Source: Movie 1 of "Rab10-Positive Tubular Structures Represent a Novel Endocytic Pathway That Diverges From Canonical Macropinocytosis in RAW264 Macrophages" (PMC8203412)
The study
The authors use light to control the small GTPase Rac1 in live RAW264 cells, a mouse macrophage line, and film how the cell surface and membrane compartments behave. The wider subject is macropinocytosis, the uptake of extracellular fluid into large vesicles.

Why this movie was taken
It is the basic demonstration of the light-control method. The cell expresses photoactivatable Rac1 (PA-Rac1), which blue light activates and which reverts when the light is turned off. A blue laser is applied only inside the blue box; the labels "PA-Rac1 ON" and "PA-Rac1 OFF" give the light state. There is a single greyscale panel, apparently phase-contrast, with no fluorescence channel in the frames seen. Parts of neighbouring cells are also in view. Playback is ×80 real speed; no clock is visible in the first or last frame, and the frame interval is not stated. Scale bar 10 µm. Whether this is the same cell as in the paper's Figure 1A is not certain.

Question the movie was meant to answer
What, if anything, changes in the cell inside and outside the boxed area while Rac1 is activated, and after the light is turned off?

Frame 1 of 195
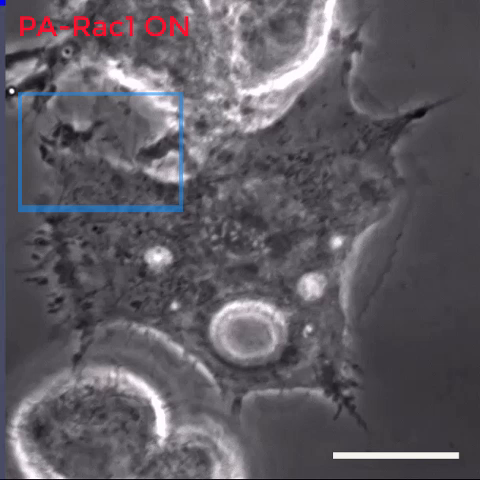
The cell is a well-spread RAW264 macrophage, a type that samples its surroundings by raising actin-filled ruffles, some of which close into fluid-filled macropinosomes. Rac1 drives this: in its active form it recruits the WAVE complex, and Arp2/3 then builds branched actin that pushes the membrane out. In PA-Rac1, a light-sensitive LOV domain blocks Rac1's effector-binding surface until blue light releases it, and it closes again in the dark. The experiment can therefore ask whether Rac1 activity in one patch is enough to reshape that patch alone, and whether the change depends on continued activity.

The light is already labelled ON, so this may not be a true resting state. The cell is anchored by pointed, branched tips with concave edges between them, and its opposite margin has a thin, smooth lamella. Inside the box, dark folds with bright borders, probably ruffles, lie beside a paler, thinner-looking area, though the overlapping neighbour makes ownership of some edges uncertain. Outside it, the cell already holds several round phase-bright vacuoles and a ringed body about 6 µm across. These are probably macropinosomes, with the largest possibly another kind of vacuole; they need not result from this illumination, so they are the baseline for judging later changes.

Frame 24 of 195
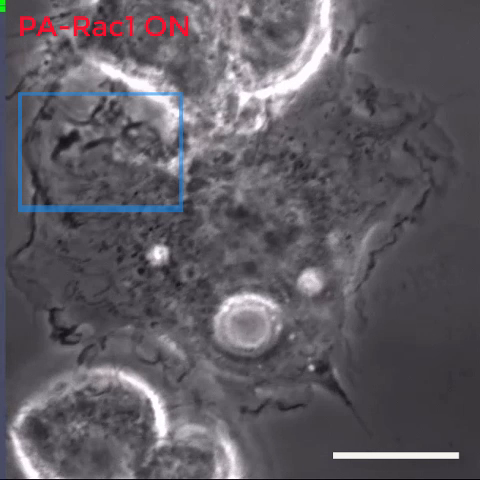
Rac1-type protrusion now dominates the cell, and it is not confined to the illuminated patch. Inside the box, thin curved folds rise across the formerly pale area first, already in the second recorded image, then multiply into a tangle of ruffles, while a continuous dark ruffle forms along the free margin. Within another image or two, unlit edges advance too: the spiky margin below the box fills in with lamella, and the concave bays on the opposite and lower sides become broad sheets with dark, folded rims. Branched actin assembly through WAVE and Arp2/3 would explain both the spreading and the ruffling.

The distant response could reflect lit PA-Rac1 diffusing out of the box before it reverts, but it follows the local one so closely, more than 20 µm away, that stray light or feedback through endogenous Rac1 is as plausible. Spontaneous spreading is not excluded without a dark baseline.

No new phase-bright macropinosome is evident among the folds. The existing vacuoles mostly persist, but a small one near the far margin fades, perhaps by shrinking or leaving focus.

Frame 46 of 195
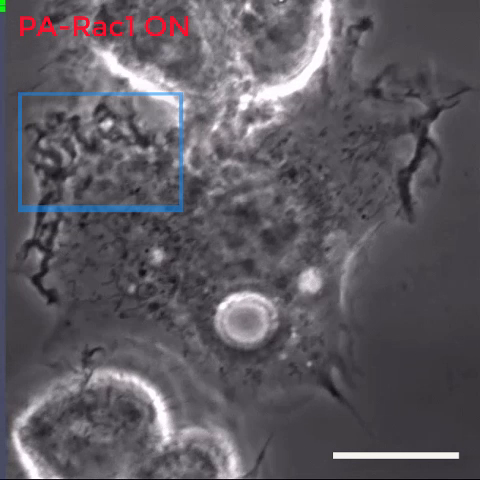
Ruffling is now concentrating in and beside the lit patch, while much of the distant spreading reverses. Inside the box, separate folds give way to a crowded network of looping ruffles, densest at the free margin and along the side facing the neighbour. This fits sustained Rac1 activity repeatedly driving branched actin assembly. The thin lamella beyond the box draws back as its margin thickens into ruffles, so membrane is being folded upward rather than spread outward.

In the unlit cell, the lower sheets lose most of their ruffles and the edge becomes smooth and concave again. The far sheet collapses into a thick, spiky ridge, while next to it a rounded sheet first fills the bay near the upper neighbour and then folds back into ruffles, so activity there has changed form rather than stopped. Competition for actin regulators, raised membrane tension or Rho–myosin contraction could each cause this withdrawal; the movie cannot separate them.

One bright pocket sits among the lit folds, perhaps a forming cup, but closure is unproven. The small vacuole below the box dims, through shrinkage or a focus shift. The large ringed body is shrinking, from about 5.5 µm across at the start to 4.7 µm, roughly a 30% loss of projected area. That loss cannot be credited to Rac1 without a dark baseline.

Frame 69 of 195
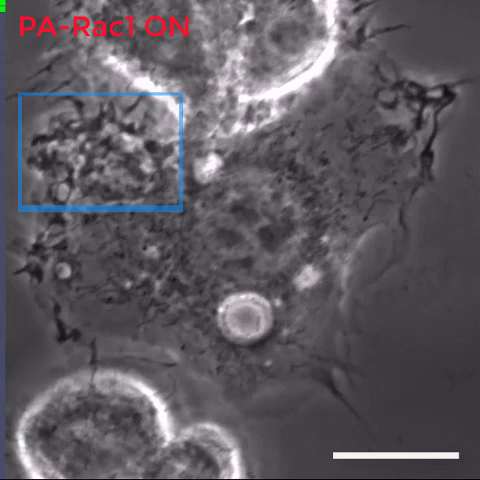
Sustained Rac1 activity is now reshaping almost the whole lit surface: ruffling spreads inward from the margin until a dense mesh of folds and bright pockets fills most of the box. Continued WAVE–Arp2/3 assembly probably keeps raising new folds before old ones subside. The bright pocket seen earlier loses its outline as the folds around it rearrange, so it leaves no traceable vesicle.

Better macropinosome candidates now appear. Two rounded, phase-bright bodies just over 1 µm wide persist near the ruffling margin, one inside the box and one below it. In earlier PA-Rac1 work, persistent activity tended to hold cups open, so these may still connect to the medium. A larger bright body appears rather quickly just outside the box, near the nucleus; fusion, a focus change or the overlapping neighbour could explain it.

Unlit regions remain active: the far ridge opens into looping ruffles, then thins and gathers toward its tip, while a thin sheet refills the bay below.

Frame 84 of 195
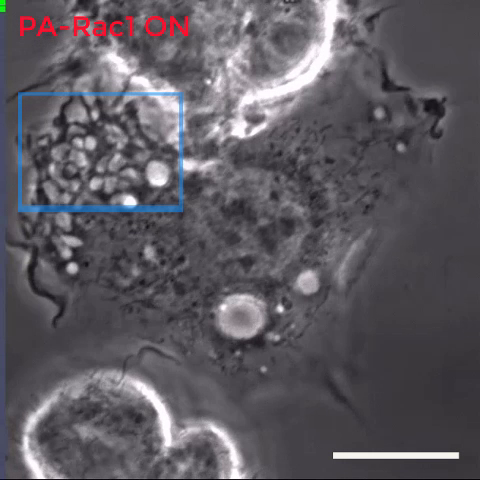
Under continued Rac1 activation, the lit surface is turning from folds into cups: the ruffle mesh resolves into closely packed, rounded phase-bright compartments divided by dark, probably actin-rich walls. Curved ruffles probably join at their sides and enclose medium. One compartment near the inner side of the box swells from a small bright spot into a smooth sphere about 2 µm wide, by fluid filling or merging with neighbours. In earlier PA-Rac1 work such cups stayed open while Rac1 remained active, so many of these may still be unsealed; phase contrast cannot tell.

The bright body outside the box, noted earlier as a macropinosome candidate, collapses into a streak, so it now looks less like a stable vacuole.

Unlit margin just below the box also forms bright compartments, consistent with active Rac1 spreading, and advances a sheet edged by a long ruffle. The far ridge shrinks to a knot, leaving two small round vacuoles, one where a ruffle loop stood. That could be macropinosome formation as local ruffling subsides.

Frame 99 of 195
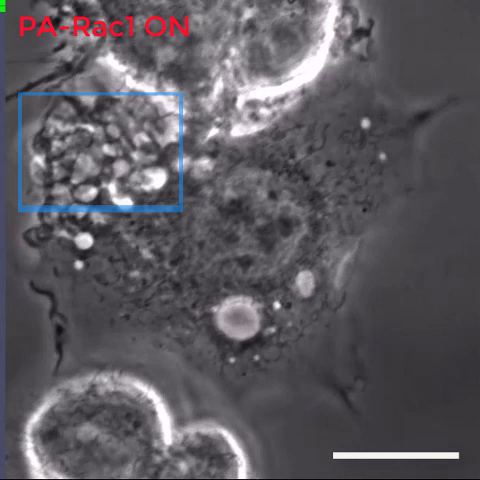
Under continued Rac1 activation the lit surface keeps remodelling its cups, and few settle into stable vesicles. The 2 µm sphere keeps its shape for most of the interval, then abruptly becomes irregular and elongated, while the bright body at the lower edge of the box enlarges and bends into a tailed form. Such rapid deformation would suit compartments still open to the medium, though fusion or pressure from neighbouring ruffles could also cause it. Roundness alone was therefore weak evidence of closure.

Just below the box, elongated compartments consolidate into a teardrop, then a compact sphere about 1.4 µm wide with a thin tail toward the ruffles. This may be a cup narrowing its neck and sealing where Rac1 activity is lower, but sealing is not shown. The smaller body beside it persists.

At the far margin the ruffled knot resolves into a thin, pointed tip, and its two small vacuoles move more than 1 µm inward and shrink slightly, as macropinosomes would, although edge retraction may contribute. Meanwhile, the sheet below the box extends toward the lower neighbour.

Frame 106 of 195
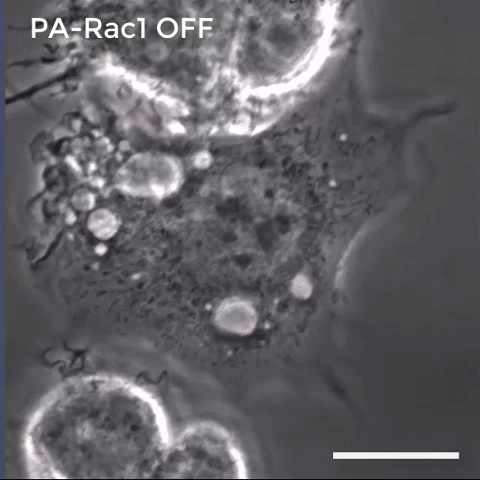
Switching PA-Rac1 off is followed by the lit surface sorting itself from a ruffle mesh into discrete, rounded compartments. LOV closure should stop Rac1 driving WAVE–Arp2/3, letting folds subside and cups seal, as in earlier PA-Rac1 work in these cells (PMC4179697). Much of the mesh has collapsed to a compact cluster with short dark ruffles at the margin, and an oval vacuole about 4.9 µm long now stands at the inner side. Its assembly began in the light, when the two distorted bright bodies joined into an arch; they were probably parts of one growing compartment rather than separate failing cups. Merging with neighbours probably enlarged it further. Below the former box stands a 2.4 µm sphere with a bright 1 µm vacuole beside it. The sphere lies where an irregular compartment had been rounding up in the light, so it may be that compartment, with the earlier 1.4 µm sphere now its smaller companion, or a fusion of the two. Sealing remains unproven for both.

Ruffling has not stopped: dark curls persist on the lower sheet. The far edge retracts, and its two small vacuoles stand roughly 2 and 4.5 µm farther inward. The unlit part of the cell changes across the switch as much as it does over about three to five ordinary recorded steps, so some time is probably missing and these changes cannot be timed against light-off.

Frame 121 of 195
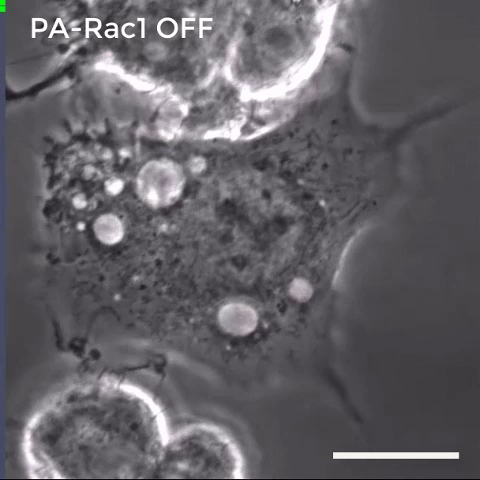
With Rac1 drive withdrawn, the formerly lit region is shifting from ruffling to macropinosome maturation. The ruffle mesh sinks to a finer texture and its free margin draws back by about 1 µm, leaving short spikes; the long ruffle just below disappears. Existing branched actin is probably disassembling without replacement.

The large oval vacuole rounds steadily into a sphere about 3.9 µm wide and moves slightly inward. Its projected area falls by about a fifth. Sealing followed by loss of fluid or membrane would do this, but so would an oval simply rounding up and gaining height. At its outer side, irregular compartments resolve into a bright sphere about 1.4 µm wide, a new macropinosome candidate.

Early on, the 2.4 µm sphere's small companion and a rounded compartment beside it both vanish in the same step as that sphere swells to about 2.8 µm, suggesting that one or both fused with it; it then shrinks to about 2.5 µm.

Across the cell, the two small vacuoles from the far margin keep travelling toward the nucleus, by about 5.5 and 2.5 µm, and become fainter. Such long runs suggest transport along microtubules rather than passive edge retraction.

Recovery is incomplete: dark ruffles on the lower sheet rearrange into knots joined by thin threads, so some protrusive activity outlasts the light there.

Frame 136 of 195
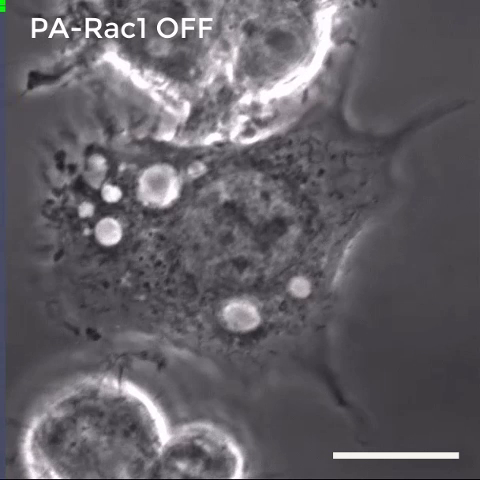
The former lit region has largely finished turning from ruffles into vacuoles. Early in this interval the fine mesh gives way to separate, rounded compartments, with dark clumps, probably collapsed folds or residual actin-rich ruffles, left around the margin. Without Rac1 driving WAVE–Arp2/3, actin disassembly probably lets the last cups close or flatten.

A new compartment rounds up near the margin, then lengthens into a paler pear shape where a smaller one had lain beneath it. This suggests fusion, though overlap or an incomplete seal could look similar. A small vacuole farther down moves inward by about 0.7 µm.

The 3.9 µm sphere shrinks to about 3.5 µm, and the sphere below it from roughly 2.5 to 2.2 µm. Both lose about a fifth of their projected area while staying round, which strengthens the case that they are sealed and losing fluid and membrane; phase contrast cannot show closure directly.

The two small vacuoles that travelled in from the far margin fade out near the nucleus, by shrinking, fusing or leaving focus.

On the lower sheet, the ruffle arms shorten to fragments and only a thin thread remains beside the lower neighbour, so the lingering protrusive activity there is fading too.

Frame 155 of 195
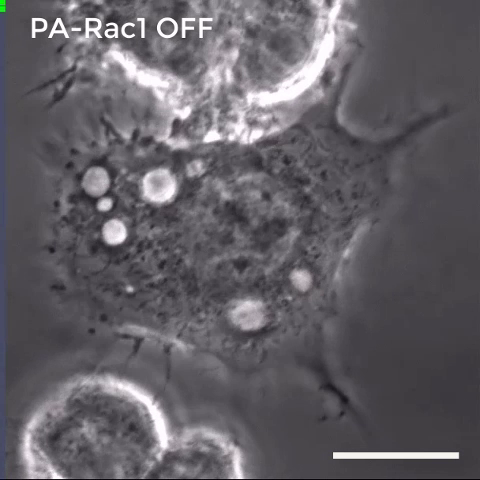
Macropinosome maturation now dominates the formerly lit region: vacuoles fuse, round up and shrink, and no new cups form there. The pear-shaped compartment touches the 1.5 µm bright sphere below it, forming a short neck. The two then become one oval, which relaxes into a sphere about 2.3 µm wide. This is the clearest fusion so far, and the rounding suggests a tension-bearing, sealed membrane. A tiny companion of the lower sphere also vanishes, by fusion or collapse.

The largest vacuole shrinks from about 3.5 to 2.8 µm, losing roughly a third of its projected area without visible fusion. It is probably exporting ions and water while tubules recycle membrane, as known for macropinosomes, but neither process is visible here.

Marginal dark clumps reduce to scattered dots, consistent with actin ruffles dismantling. The lower sheet's edge sharpens, with thin threads left outside it, probably retraction fibres. A small ruffle loop still forms at the far lower tip, and one appears briefly on the upper neighbour, so some ruffling needs no ongoing illumination.

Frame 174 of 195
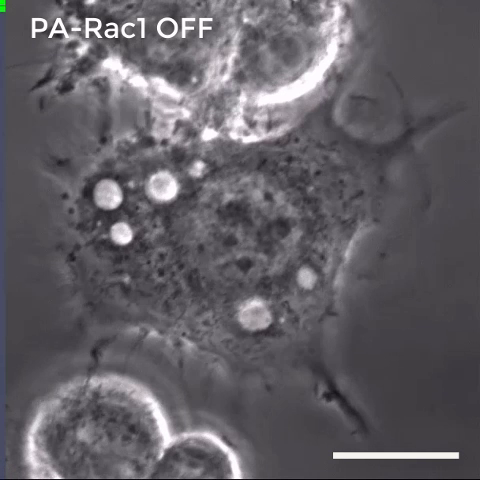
The macropinosomes keep fusing and condensing with no new ruffling in the formerly lit area. Early on, the roughly 1.1 µm vacuole vanishes as its larger neighbour elongates into the same space, then rounds up at about 2.4 µm while moving inward. Together these changes strongly suggest fusion and membrane relaxation. The largest vacuole shrinks further, from about 2.8 to 2.5 µm, and the lower one from about 2.0 to 1.8 µm. Both probably continue to lose fluid and membrane. The largest loses about a fifth to a quarter of its projected area, against roughly a third over the previous stretch of the same length, so its shrinkage is slowing.

The formerly lit margin withdraws by about 1 µm, with scattered dark remnants along it, as expected where branched actin is no longer replenished.

Elsewhere the lower tip's ruffle loop collapses into a thick ridge, while late in the interval a thin, rounded sheet with a dark fold fills the bay near the upper neighbour. Its owner is uncertain, but protrusion there, well after light-off, is more likely endogenous activity than residual PA-Rac1 signalling.

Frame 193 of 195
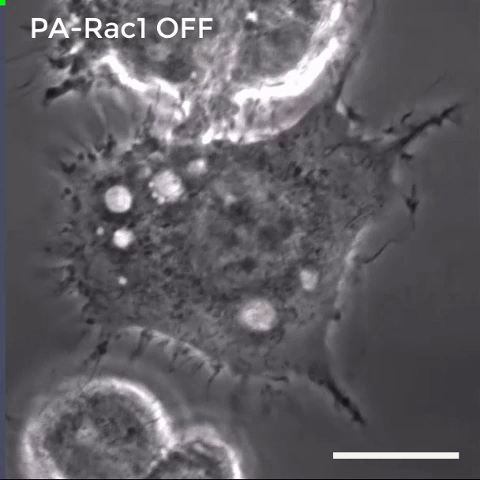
Macropinosome maturation is entering a less orderly phase. The largest vacuole stops shrinking and changes form instead: its outline becomes scalloped, smooths briefly, and is then studded with small bright beads. These could be fluid-filled buds splitting off, as in macropinosome vesiculation elsewhere, or small endosomes docking before fusion; phase contrast cannot tell which. Its two neighbours stay largely rounded and condense, from about 2.4 to 2.1 µm and 1.8 to 1.4 µm, the larger moving inward by nearly 1 µm. The older ringed vacuole across the cell changes little here, from about 2.7 µm, but only after shrinking from 5.5 µm since the start, so it may simply be further along the same course.

Two bright dots about 0.5 µm wide become distinct near the formerly lit margin. They may be small endosomes, but a late focus shift blurs the nucleus and sharpens the periphery, which may also exaggerate the beads and marginal spikes.

The rounded sheet near the upper neighbour collapses early, leaving a concave edge, so that protrusion was brief. Small ruffles still curl along the far edge, again without illumination, while no new ruffle mesh forms where the light had been.

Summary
Rac1 drives ruffling through WAVE and Arp2/3, and this macrophage appears to need sustained Rac1 activity to raise ruffles but a fall in activity to resolve them into vesicles, as earlier PA-Rac1 work in these cells reported (PMC4179697). No clock is shown, so times are frame numbers; only 53 frames are distinct images, one about every 10 s if the file plays at 30 frames per second at the stated ×80. Under light, folds appeared inside the box by frame 5 and unlit edges spread from about frame 9. Ruffling then concentrated in the lit patch (frames 46–69) and became a mesh of bright compartments (frame 84), several of which deformed, as open cups might (frame 99). The label switches to OFF between frames 105 and 106. By then the mesh was sorting into rounded vacuoles, although the largest had begun assembling in the light. From frames 106 to 136 ruffles subsided, probably through actin disassembly, and vacuoles rounded up. By frame 174 they had fused and shrunk: the largest fell from 3.9 µm at frame 121 to 2.5 µm, consistent with sealed macropinosomes losing fluid and membrane. At frame 193 it was beaded.

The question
The movie answers partly. Inside the box, activation was followed by dense ruffling and cup-like compartments (frames 5–105). After light-off, ruffles subsided and rounded vacuoles fused and shrank (frames 106–193), with no new ruffle mesh there. Outside the box, edges spread by frame 24 and many withdrew by frame 46, the far ridge ruffled at frame 69, and small ruffles continued after light-off. The response was therefore strongest in the lit patch but not strictly confined to it. Missing are a dark baseline, a light-only control, an actin or Rac1 readout and proof of vesicle closure. The unlit cell changes across the switch as much as over about three to five ordinary steps, so a recording gap there is likely and prevents timing against light-off.

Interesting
1. Vacuoles present from the start, outside the box, shrink too: the ringed one from about 5.5 µm to 4.1 µm by frame 69, 2.9 µm by frame 136 and 2.7 µm at the end, and its smaller neighbour from 2.1 to 1.5 µm. Shrinkage is thus not special to the lit region or to light-off. They may be earlier macropinosomes maturing, or vacuoles supplying membrane to the ruffles. I am confident of the shrinkage, not its cause. Preloaded dextran, a membrane marker and unlit cells would test this.

2. Two small vacuoles appear at the unlit far margin as its ruffles subside (frames 75–84). They move inward, travel a further 5.5 and 2.5 µm toward the nucleus between frames 106 and 121, and are lost from view by frame 129. Endogenous Rac1 or diffusing PA-Rac1 may have made macropinosomes there, then carried along microtubules. Confidence is high for the movement and moderate for the identity. A Rac1 biosensor, fluid dye, nocodazole and a light-insensitive mutant would help.

3. The largest vacuole stops shrinking and becomes beaded (frames 189–193). This may be budding or docking of small endosomes. Confidence is low because focus shifts. Z-stacks with fluid dye, Rab5/Rab7 and sorting-nexin markers, or PIKfyve inhibition, could distinguish them.

